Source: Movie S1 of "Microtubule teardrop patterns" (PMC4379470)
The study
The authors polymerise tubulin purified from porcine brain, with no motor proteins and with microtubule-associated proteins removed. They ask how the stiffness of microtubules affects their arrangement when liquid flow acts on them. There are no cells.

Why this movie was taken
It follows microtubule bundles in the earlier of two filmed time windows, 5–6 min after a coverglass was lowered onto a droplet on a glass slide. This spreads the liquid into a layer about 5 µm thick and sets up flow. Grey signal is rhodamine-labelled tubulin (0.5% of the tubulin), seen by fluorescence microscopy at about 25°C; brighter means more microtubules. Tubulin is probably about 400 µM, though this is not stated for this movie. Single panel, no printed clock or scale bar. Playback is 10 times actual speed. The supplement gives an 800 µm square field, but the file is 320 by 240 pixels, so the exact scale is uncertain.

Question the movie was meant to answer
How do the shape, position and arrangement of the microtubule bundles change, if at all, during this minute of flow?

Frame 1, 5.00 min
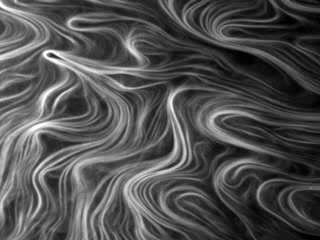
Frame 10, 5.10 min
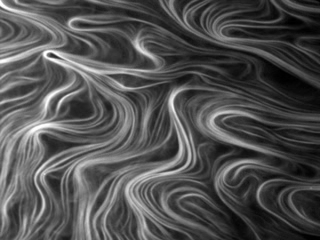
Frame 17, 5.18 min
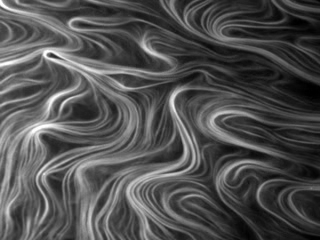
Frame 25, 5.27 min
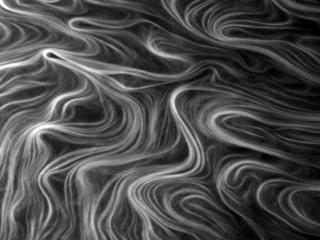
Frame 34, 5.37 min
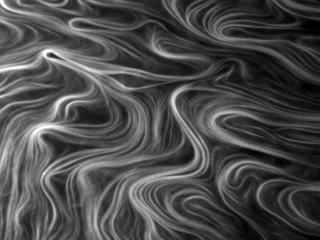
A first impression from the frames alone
A moving fold end rounds and slows, possibly becoming a new held hairpin. Seen: the upstream end of the short fold drifts clearly at first, then becomes a rounded turn pointing upstream and creeps very little by the last seconds, while neighbouring strands still stream past. Most other held turns are already held when the movie starts, so this may be the only one caught forming. Inference: the bundle may have caught on the glass or tangled with neighbours. Local slowing of the liquid is an alternative.

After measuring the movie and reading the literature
A drifting fibre fold rounds and nearly stops
In a thin flowing layer of microtubule bundles, one moving fold rounds into a hairpin and almost stops, an event the source paper already pictures in its Figure 3A, and what holds it back cannot be told from the movie.

What cannot be tested comes first. The movie has no marker of the liquid, no depth and no change of glass surface, so the cause of the slowing is open. The other two movies contain no fast-moving patches (0 of 143 and 0 of 180) and cannot repeat the event. The finding rests on one fold in one movie, with one comparison fold.

The fold itself is real. A bright S-shaped bend drifts with the stream, opens into a U and ends as a narrow hairpin pointing upstream. Its rightward speed is 0.98 px/frame early, 0.19 in frames 40-52, 0.37 in frames 58-76 and 0.10 at the end, in 45 overlapping tracks of this one fold. Kymographs agree, and held folds elsewhere move under 4 px.

Is the slowing special to the fold? Partly. By frames 40-52 the tip kept about 29% of its early speed, while four of five surrounding regions kept 50-75%. The fifth, downstream, kept 32%, the same as the tip. At the end, strands just behind the fold had stopped as well, while the other four regions still moved faster than the tip; for the lane beneath, this depends on the analysis window. The brief re-acceleration appears in the regions above and downstream too. It is therefore weak evidence for a slipping attachment, and I have lowered that reading. The second fold slows without clear selectivity and without a comparable re-acceleration.

The likeliest account, by inference, is mechanical resistance from neighbours, limb tension or glass as the bend becomes a teardrop. I give this about 60%, and a glass snag alone about 20%. Shielding or fading flow could do much of the same. The fold cannot be called permanently held, because the movie ends shortly after it slows.

The source paper already shows this event. Fig. 3A follows this very fold at five times, with arrow 4 on the rounding bend as an example of accumulation and arrow 5 on a limb said to break. Fig. 2A marks the second fold as a forming nucleus, so this is not the only hairpin caught forming. The text says condensed bundles were pinned, and the supplement mentions microtubules fixed on glass and models the teardrop top as clamped. No speed curve was found in the main figures or the supplement pages viewed.

Sheared actin hairpins (PMC6432445) are only a distant analogy. What remains new is a set of speed measurements on a published event: low interest.

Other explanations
1. Local or general slowing of liquid, including shielding by the large held hairpin downstream. For: downstream strands slow as much as the tip and regain speed in the same window; fold 2 slows with its neighbours; field median falls from 0.36 to 0.18 px/frame. Against: four other regions keep 50-75%. Strand speed is not liquid speed. About 30% as main cause.
2. Changing pull from the lower limb. It opens into a loop as the tip slows, near the 15-30 s interval of Fig. 3A arrow 5. Breaking time not measured. A form of mechanical cause; about 20% and included in the 60%.
3. Movement to a slower depth in the 5 µm layer. No depth information. About 10%.
4. Tracking, drift or splice artefact. Rejected by held controls, match quality and kymographs. Under 3%.

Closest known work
PMC4379470 (source, opened): the same fold in the same movie, same rounding and near-stop in Fig. 3A; pinning proposed in the text. Left as new: only the speed measurements. PMC6432445 (opened at its hairpin passages): sheared entangled actin solutions with topologically preserved hairpins; same idea of entanglement holding a bend, but single filaments, and no bundle fold stopping in flow in the passages read. PMC4657045 (listing only, not opened): buckling of microtubules on a compressed elastic medium with kinesin; no liquid flow in the listing. Six searches listed nothing closer.

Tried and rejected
Drift, duplicated frames and tracker error. 'Only one caught forming': rejected, 2 folds examined form in this movie and the authors mark both. My first reading of slip and lock was weakened by a check, because neighbours share the re-acceleration. The search giving 28 of 94 fast-then-slow patches includes overlapping patches and strands arriving at existing folds, so it is not a count of hairpins. One intended held control at (51,77) followed passing strands and was discarded; upstream strand tracks matched poorly (minimum 0.75-0.79), so optical flow was used.

